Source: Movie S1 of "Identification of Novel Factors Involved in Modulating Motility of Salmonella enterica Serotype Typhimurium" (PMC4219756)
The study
The authors screen a library of 1023 single-gene deletion mutants of Salmonella Typhimurium ATCC14028 for how far they spread from the inoculation site on swimming agar (0.3% agar) and swarming agar (0.6% agar with 0.5% glucose), and measure flagellin on the bacterial surface of selected mutants.

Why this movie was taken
It shows the wild-type organism on swarming agar, as the reference for two companion movies of deletion mutants (fimZ and STM1630). It is a single greyscale view with no fluorescent marker described and no printed label, clock or scale bar. The original file name, WT_400x_6h, suggests 400x magnification and about 6 h after inoculation, but the paper does not spell this out. The movie has 101 frames; the frame interval, total duration, scale and imaging temperature are not stated. The paper does not say which regions of the image are bacteria and which are agar.

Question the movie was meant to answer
How do wild-type bacteria behave on swarming agar over the recording, and does their position on the surface change, in which direction and how steadily?

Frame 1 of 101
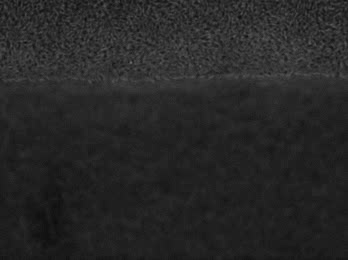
Wild-type *Salmonella* Typhimurium is probably filmed here at the edge of a swarm, where a crowded population meets agar it has not yet colonised. The paper does not label the regions, but the densely grained zone has the rod-scale texture expected of packed cells, while the smooth expanse beyond it looks like bare agar. The cells give their own contrast, since nothing is labelled.

From other work, each cell carries several long flagella whose rotary motors, driven by the proton gradient, bundle the filaments to push the cell forward; on 0.6% agar with glucose, cells move together in a thin film of liquid drawn from the agar, helped by osmolytes and surface polysaccharide. Cells at the rim are held back by surface tension and the limit of that film, so the front should advance only as cells and fluid press outward and growth supplies more cells. The movie asks whether wild type does this, how steadily and in which direction, as the reference for the fimZ and STM1630 mutants.

At this moment the front is nearly straight and continuous, with a thin rim that is probably the edge of the film and its outermost cells. No scouts or fingers clearly project onto the agar. One frame cannot show whether the cells are swimming or the front is moving.

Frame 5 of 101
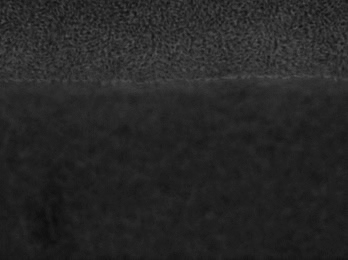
The cells behind the front are probably already swimming vigorously, while the front itself creeps. Well inside the crowded zone, the rod-scale grain rearranges so fully from one frame to the next that I cannot follow any single cell, whereas the faint marks in the agar ahead stay put. That makes stage drift an unlikely cause, and camera noise should have disturbed the smooth agar as well, so the earlier reading of the grained zone as the population gains support. Passive jostling or flow in the film could contribute, and the unstated frame interval prevents any estimate of speed.

The rim keeps its gentle contour but moves toward the bare agar by about a quarter of a cell length in these four steps, small but more than the frame-to-frame scatter. The contrast fits a swarm in which flagella stir cells within the fluid while surface tension probably holds the outermost ones at its edge, so individual motion becomes only slow expansion. No cells visibly break out ahead.

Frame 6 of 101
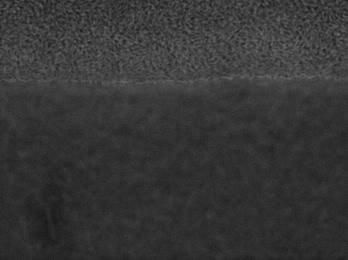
The swarm keeps churning while its edge shifts too little to judge in one step: the grain deep in the crowded zone is again almost completely rearranged. The whole field brightens, bare agar included, so this is a change in lighting or exposure and not a rise in cell density.

The outermost cells behave differently from those behind them. Within about one cell length of the rim, part of the pattern carries over from the previous frame, so cells there probably move less freely, although some short bright segments along the rim do break up and re-form as if cells were being turned, jostled or swapped. In *E. coli* swarms, cells often become jammed and escape by reversing direction (PMC7326100). Something like that here would let cells pause at the boundary while surface tension holds the film edge, but single cells cannot be followed to test it, and small ripples in the film edge could look similar.

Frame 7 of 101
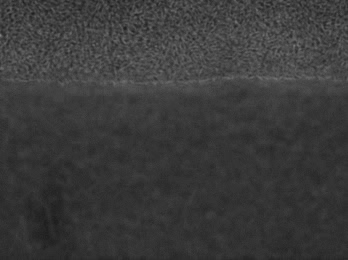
The swarm keeps its cells in motion while its border creeps outward. The grain deep in the crowded zone is again wholly rearranged, and faint marks in the agar hold their place, so the turnover belongs to the population. Since frame 1 the rim has gained a little under half a cell length of bare agar; a couple of tiny bumps face the agar, and no single step is large enough to see on its own.

The grain fades just inside the rim, as it did a frame earlier, and right at the rim some of the pattern survives the step. The liquid film probably thins to a wedge there, leaving fewer layers of cells or cells that move less freely, although a sloping surface that takes them out of focus could also soften the grain. If swimmers do press on such an edge, small bumps could come and go while the line behind them advances slowly; only bumps that persist and merge would show one stretch running ahead.

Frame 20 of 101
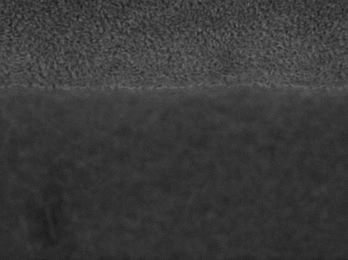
The swarm is clearly gaining ground: its whole front has moved onto the bare agar while the marks in the agar stayed put, so this is expansion rather than stage drift.

The front moves out a little at a time, with no clear jump or retreat, by about one cell length judging from the grain, somewhat faster than the average for the recording. The stretch that lagged advances fastest toward its outer end, so the shallow indentation there flattens. Surface tension probably helps smooth such a dent, though extra cells or fluid arriving locally would do the same.

The crowded zone keeps rearranging and stays grained up to the rim, so cells are filling the new ground. Flagellar stirring and spreading fluid probably carry them outward together, but the front's advance alone does not prove propulsion: on similar glucose agar, *Salmonella* without flagellar filaments still spreads, at more than half the wild-type rate, probably because fermentation draws water out of the agar (PMC12632270). Without a frame interval, growth's share is unknown. No scouts run ahead.

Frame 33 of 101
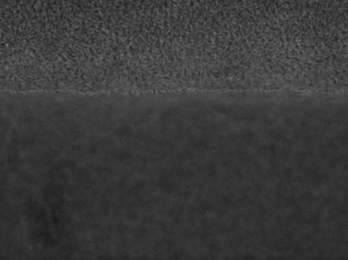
The swarm keeps expanding as one sheet, gaining somewhat less than one cell length of agar while the marks in the agar stay put. The gain is shared about equally between the first and second halves of the interval and shows no retreat, so the supply of cells and fluid from behind is steady, at a pace slightly slower than in the previous interval.

The lagging stretch has now caught up, leaving the front almost straight. This supports surface tension smoothing the film edge, though local cell supply remains possible. The little bumps along the rim keep changing without growing into fingers, so the cells there seem to share one boundary.

Rearranging grain follows the rim outward, so the population fills ground as it is gained. A faint pale band about two cell lengths wide lies just outside the rim and moves with it; it may be a cell-free lip of fluid that wets the agar ahead of the cells, or only an optical halo from the sloping edge.

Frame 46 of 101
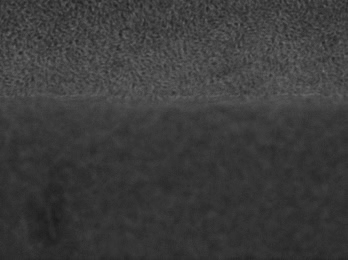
The swarm keeps spreading as one sheet, moving most of another cell length onto the bare agar along its whole width. It advances in small steps without visible retreat, at nearly the pace of the interval before. Cells and fluid are probably still being supplied from behind faster than the film edge resists them.

A faint dark patch inside the crowded zone holds its place as the grain turns over around it and the rim moves away from it. The same mark sits at nearly the same place in the field in a companion movie, so it probably lies in the optics and says nothing about whether the layer of cells slides over the agar. The turnover of the grain itself still shows that cells move within the population while the edge only creeps.

The front stays nearly straight and small clusters at the rim come and go without budding into fingers. The pale band ahead advances at about the same width, so if it is a lip of fluid, cells and liquid are spreading together; an optical halo would also keep pace.

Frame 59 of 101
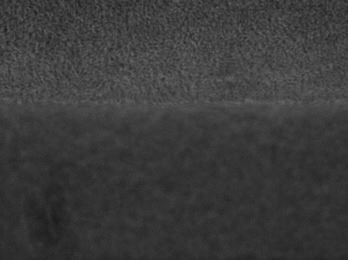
The swarm keeps taking agar as one sheet, gaining about one more cell length while the marks in the agar ahead stay nearly fixed. Most of the gain comes in the first half of the interval, around frames 46 to 52; after that the rim inches forward at about half that pace, without visible retreat. The film edge may have been held briefly by the agar until cells and fluid built up behind it, but an uneven supply from the interior would give the same brief surge.

Near one end, the rim briefly lags and then draws level, so the front is again almost straight. Neighbouring stretches remain coupled, probably through surface tension, though cells arriving locally could also fill the dent.

The grain deep in the crowded zone is still replaced at every step, whereas the pattern within about a cell length of the rim partly survives from one frame to the next. The outermost cells therefore probably move less freely than those behind them, even while the edge they line moves outward. A thin film edge that confines them would explain this.

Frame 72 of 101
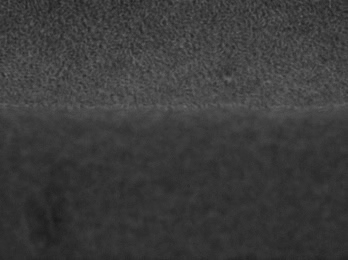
The swarm keeps pushing outward as one sheet, gaining most of another cell length of agar. Since the start, the marks ahead have slipped sideways by about a third of a cell length, but not in the direction of the advance, so stage drift cannot explain the gain. The gain is spread evenly over small steps, which makes the surge around frame 50 look like a local irregularity and not part of a regular cycle of pinning and release.

The front stays straight to well within a cell length, but its detail changes. Toward one end the last stretch falls behind by about a third of a cell length from about frame 62 and has begun to catch up by frame 72. Next to it a broad, shallow bulge leads by even less. Cells and fluid probably arrive a little faster there, or the agar holds the lagging edge more strongly. The bulge keeps a continuous rim and sends out no finger or scout.

Grain fills the bulge and keeps rearranging, so cells occupy the new ground.

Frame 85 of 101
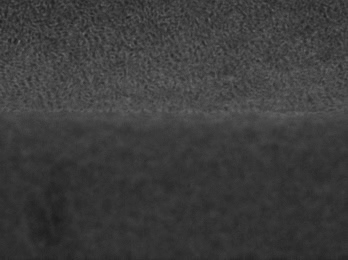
The swarm keeps spreading onto bare agar, gaining somewhat less than one more cell length along its whole width. The gain comes in small outward steps with no visible retreat, at nearly the same pace as the interval before. This supports a fairly steady supply of cells and fluid from behind over a regular cycle of pinning and release.

The front loses some of its straightness near one end. The shallow bulge there grows around frames 79 to 81, until it leads its neighbours by about half a cell length, and it still leads at frame 85, while the lagging rim beyond it draws level. A local push of cells or fluid, or release of the film edge by the agar, probably let that stretch jump ahead. It does not run on into a finger: the rim stays continuous around it, as expected if surface tension ties neighbouring stretches together, though it has not yet levelled the difference.

The grain behind the bulge keeps rearranging, so the ground it gained is occupied by cells and not by fluid alone.

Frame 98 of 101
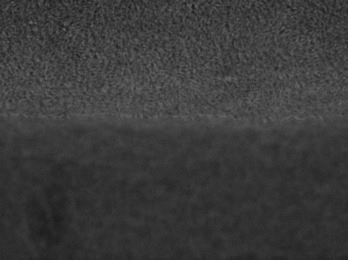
The swarm is still expanding as one sheet near the end of the recording, with its whole rim most of a cell length farther onto the bare agar. It moves in small steps without visible retreat. Over the movie the marks ahead have slipped by about half a cell length sideways and a quarter back toward the swarm, so stage drift cannot explain the gain and hides a little of it.

The bulge near one end still leads by a little under half a cell length, and late in the interval the stretch beside it moves up to join it, which widens the lead and leaves a small step in the rim. A group of cells or a little fluid probably pushed that edge forward, or the agar released it there. The step is too shallow to call a finger, and no scout leaves the film.

Grain keeps rearranging behind the rim. Over the movie, wild type has therefore advanced about six cell lengths outward, persistently and nearly evenly, much more slowly than its cells appear to rearrange. That fits swimming cells confined by a slowly spreading film, with growth's share still unresolved.

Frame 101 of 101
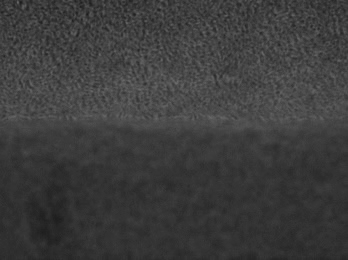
The swarm ends the recording still churning and still creeping outward. Over these last three steps the rim gains a fraction of a cell length, which is about what its average pace predicts, so nothing here suggests that the front is stopping. The grain deep in the crowded zone is replaced at every step, while the pattern close to the rim partly survives, so cells at the boundary probably remain more hindered than those behind it.

The small step near the older bulge neither grows nor buds and looks slightly less distinct, so it was probably a brief local push or release at the film edge, not the start of a finger.

Wild type therefore holds one coherent front that moves only outward, in small and nearly even steps. Flagellar motion probably keeps cells and fluid mixed behind it, while the spreading film limits the pace; the movie cannot separate growth or osmotic spreading from propulsion, or give a speed.

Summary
Wild-type *Salmonella* probably swarms here as a crowded layer of swimming cells in a thin film of liquid on the agar. From other work, rotating flagella drive such cells, while surface tension holds the outermost ones at the film edge. Deep in the crowded zone the rod-scale grain is almost completely rearranged at every step, while the agar ahead keeps its pattern, so the cells are moving within the population. Within about a cell length of the rim, part of the pattern survives from frame to frame and fades over several frames, so the outermost cells probably move less freely.

The rim advances from the start: a little under half a cell length by frame 7, about one more by 20, and somewhat under or about one in each later interval, up to the last frame. A dent near one end is mostly levelled by frame 20 and gone by 33; a shallow bulge shows by 72, grows to about half a cell length by 81, and then widens without becoming a finger. Cells fill the new ground right up to the rim. Cells and fluid probably spread together, with growth contributing an unknown share. No scout leaves the sheet.

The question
Wild-type cells rearrange constantly, and their front moves in one direction, from the crowded zone onto bare agar, without visible retreat. The advance totals about six cell lengths (roughly five to eight, judged from the grain). Frames 1, 46, 72 and 101 show it best: the gain between them is nearly proportional to the number of frames. The pace is steady overall, with slightly faster spells at frames 7 to 20 and 46 to 52. The agar marks slip by about half a cell length sideways and a quarter back toward the swarm, so stage drift cannot explain the advance.

The movie answers direction and persistence clearly, but steadiness only relatively, assuming evenly spaced frames. It gives no speed, because interval and scale are unstated, and the identity of the regions is inferred. Per frame, the front advances about one and a half times as fast in the fimZ movie and more than five times as fast in the STM1630 movie, which is a true comparison only if all three share the same interval and scale.

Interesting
First, a faint pale band stays just ahead of the rim as it advances (frames 46, 72, 101). It could be a cell-free lip of fluid that wets the agar before cells arrive. Confidence is low: the band is about as wide ahead of the much faster STM1630 front, which an optical halo would explain simply. Fluorescent dye or tracer beads in the film, or interferometry, would tell.

Second, the front keeps its bumps shallow instead of fingering, and its early dent is levelled. Surface tension could couple neighbouring stretches; the lack of fingers is clear, the cause only moderately likely. Adding surfactant should change this if it is right; in other work, an intermediate dose of Tween-80 made wild-type colonies irregular in shape, and more made them expand faster (PMC12632270).

Third, the front creeps at a nearly constant pace while cells behind it rearrange far faster, so expansion may be limited by fluid or growth more than by swimming speed. A thin-film model of swarms, in which osmolytes near the edge draw fluid from the agar, also gives a front of constant speed (PMC6491038), and *Salmonella* without flagellar filaments can spread on similar glucose agar (PMC12632270). The contrast is clear, the limiting factor a guess. Tracking sparse GFP-labelled cells while blocking division, comparing mutants without filaments or altering humidity would separate these contributions.

